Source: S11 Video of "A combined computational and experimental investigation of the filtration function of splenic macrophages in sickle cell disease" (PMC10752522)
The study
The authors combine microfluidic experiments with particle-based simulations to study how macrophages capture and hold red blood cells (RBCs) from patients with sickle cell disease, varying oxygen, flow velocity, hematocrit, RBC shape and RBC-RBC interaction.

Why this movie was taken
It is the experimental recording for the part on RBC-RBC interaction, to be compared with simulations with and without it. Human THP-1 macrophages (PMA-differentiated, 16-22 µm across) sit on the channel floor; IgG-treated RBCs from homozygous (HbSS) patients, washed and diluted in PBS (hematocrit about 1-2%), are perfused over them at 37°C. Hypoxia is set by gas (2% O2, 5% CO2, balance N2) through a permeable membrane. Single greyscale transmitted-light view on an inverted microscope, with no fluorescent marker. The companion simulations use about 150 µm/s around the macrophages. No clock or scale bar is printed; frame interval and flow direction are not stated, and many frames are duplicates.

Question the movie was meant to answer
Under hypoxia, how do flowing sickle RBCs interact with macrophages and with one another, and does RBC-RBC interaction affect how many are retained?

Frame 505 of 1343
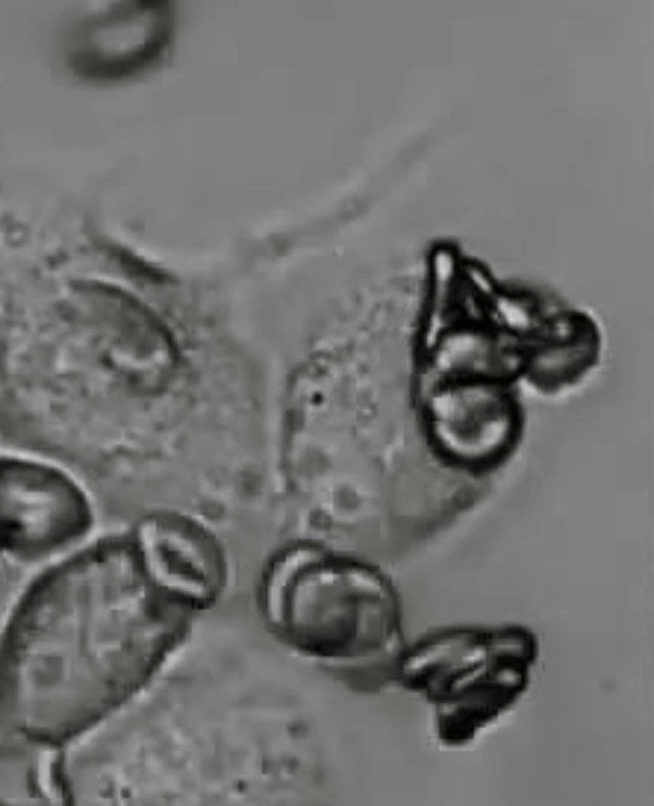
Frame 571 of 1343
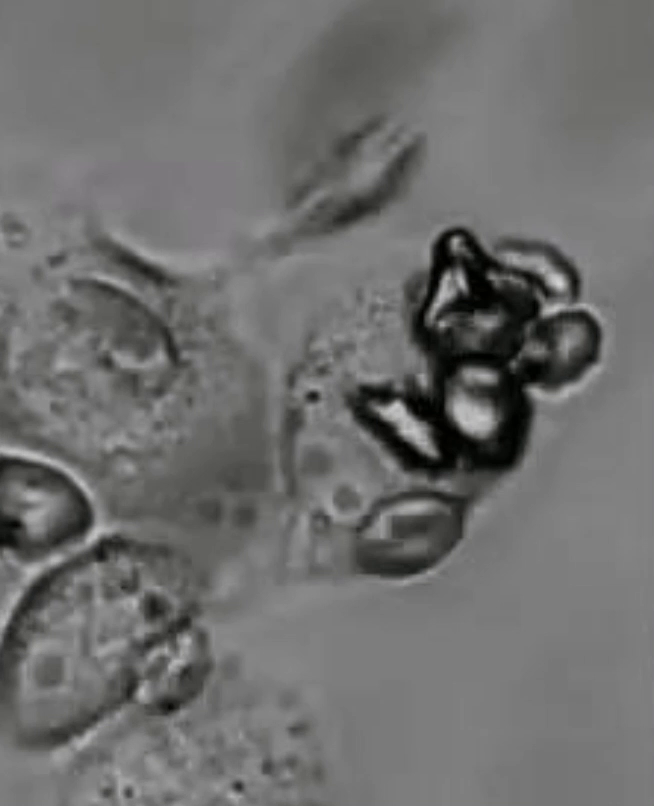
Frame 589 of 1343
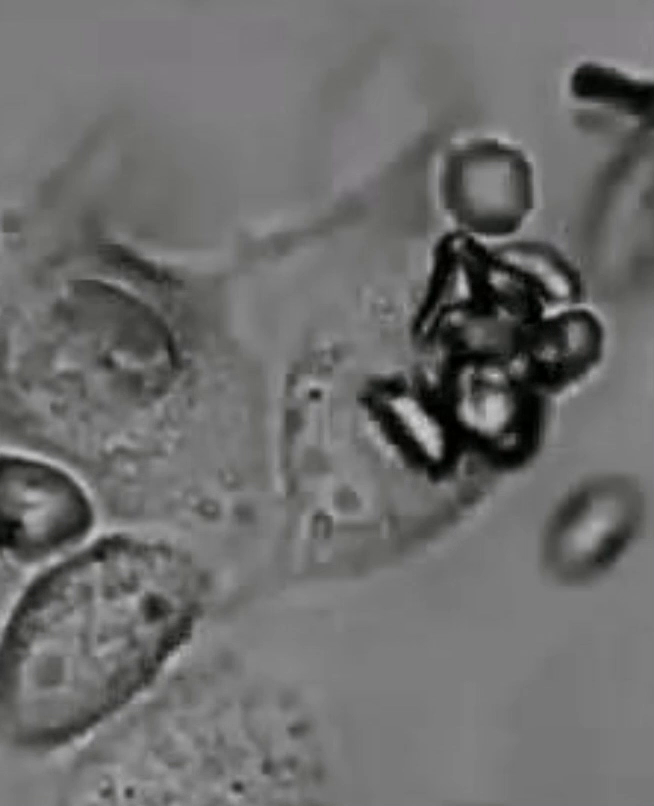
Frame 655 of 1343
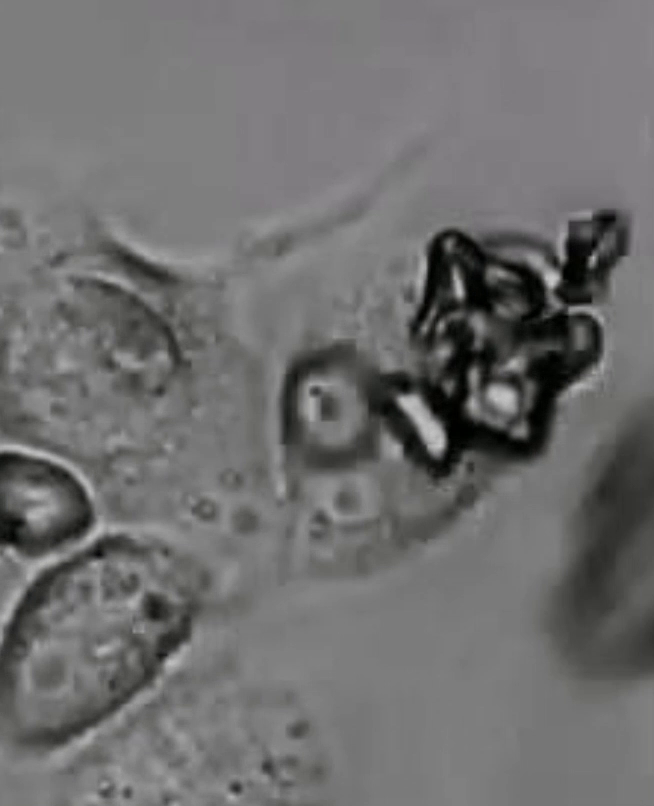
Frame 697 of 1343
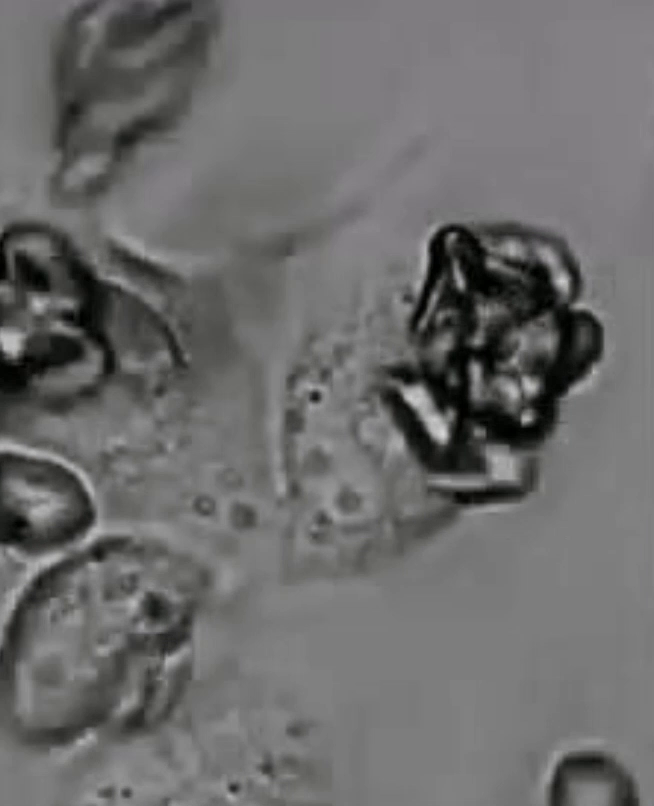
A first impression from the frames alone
Travelling RBC aggregates may feed the traps by splitting: part is left behind and the rest goes on. Three additions fit partial capture of a group. A touching pair reached the cluster and only the disc-like cell stayed (445-463). A blurred clump lay upstream of the cluster at 765; in the next distinct view the lower edge had become bulkier and a pale mass lay on the outer side, and both persisted. The elongated-speckled pair on the lower macrophage was first seen beside a large clump and stayed when the clump moved on (about 1141-1153). Inference: an aggregate delivers several cells at once, and weak RBC-RBC bonds break when one member is anchored. RBC-RBC interaction would then act through delivery as well as through bonding to cells already held. Only the first split is directly traceable; the 765-769 link is a guess from position and timing.

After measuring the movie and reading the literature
Do red-cell clumps split at the trap?
In none of the three proposed cases was a travelling clump of sickle red cells shown to leave some cells on a macrophage and carry the rest on: one "pair" arrived as separate cells, and the other two cases cannot be traced.

The proposal is that sickle-cell aggregates feed macrophage traps by splitting: part is held and the rest goes on. Of three proposed cases in S11, none is demonstrated. The deciding tests, following every clump before and after contact and comparing captures per single cell and per aggregate, cannot be run, because the movie gives a distinct view only every sixth file frame.

The first case was called directly traceable. Two touching discs reach the cluster; one stays and the other is gone by 469. In both preceding views the leading disc is free of other red cells, and its motion predicts its place at 445 to within 25 px. The gap to the nearest fitted object at 439 is about 58 px, less than a cell diameter, and the follower's identity is uncertain. The simplest reading is that separate cells met at the macrophage margin and parted. Whether they bonded briefly is untested.

The second case is a real gain of unknown source. A clump lay upstream at 763, but a lone cell was already at the cluster's outer side and no remainder of the clump is seen later. The outer mass was lost by 853. The lower-edge gain has no visible single-cell source, which leaves whole-clump capture open.

The third case is undecided. A pair touches a large clump at 1141 and stays when the clump leaves. An object cut by the frame edge at 1135 may be the pair arriving first, or the clump's leading tip.

Other clumps do not settle it. Cluster change was low after 967 and 919, intermediate after seven others, and high around 211, 559, 583, 691 and 1273, the last inflated by drift. The high values after nearby clumps favour delivery by clumps. The measure is coarse: two null intervals were as high as 1653 and 2577.

In S14, also hypoxic, 0 of 3 followed group contacts was a partial capture: one object stayed, one group attached whole, and one came apart with neither cell kept. In S3 one held pair left still joined, but under normoxia and detachment flow. S9, S7 and S13 were only sampled.

Fig 4 of the source paper is made from this movie and already describes cluster filtration, in which one aggregate delivers several cells. The opened PNAS study reports upstream cells clustering on attached ones. What would be new is shedding of part of a clump, and that rests on one undecided event at 1141.

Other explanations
(a) Partial capture of a travelling aggregate. Event 3: about 0.3; clump and pair are in contact at 1141, the pair stays and the clump leaves, but the object at 1135 may have arrived first and been overtaken. Event 1: about 0.1. Event 2: about 0.2.
(b) Whole-aggregate capture at 763-769 (the paper's cluster filtration): about 0.35. For: clump upstream, unexplained lower-edge gain, no remainder seen. Against: a remainder could leave between views; a single cell was at the outer side. 1 of 3 groups followed in S14 (2059-2150) attached and stayed whole.
(c) Weak RBC-RBC bonds break because one member is anchored: about 0.2, untested here. 1 S14 group (1373-1450) came apart on the macrophage, but neither member stayed. The 1 held pair in S3 left joined, in normoxia and detachment flow, so it does not test hypoxic bonds.
(d) Rearrangement or refocusing explains part of the 769 change: about 0.2.

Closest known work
Nearest opened: PMC10752522 (source). Same: one aggregate delivers several cells. Different: no splitting. PMC9963977 (opened, keyword passages): upstream RBCs cluster on attached RBCs by agglutination, and a few instances of RBC-RBC adherence; splitting of arriving aggregates is not in those passages. Seen in search only, not opened: PMC10312537 (preprint of the source) and PMC9763627 (RBC doublet disaggregation, no macrophage in the abstract opening). Left as new: only the possible shedding at 1141-1147, one undecided event.

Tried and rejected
Changed-pixel counts per clump cannot count single cells: nulls reach 2577 and event 1 gives 2889. The claim in my first version that most clumps left with little gain is withdrawn: only 967 and 919 are low, and 919 (739) is still above the three quiet nulls. The claim that the trap grows by a mixture is narrowed, since only one single-cell capture (511-523, 7293 px in a window that also includes an outer-edge gain) was followed by eye. Stage drift is about 2 px or less at sampled frames before 1225 and does not explain the listed events. In S14, 848-883 was considered as a partial capture, but the object stayed. Four searches found no report of partial aggregate capture by macrophages; this is weak evidence of absence.

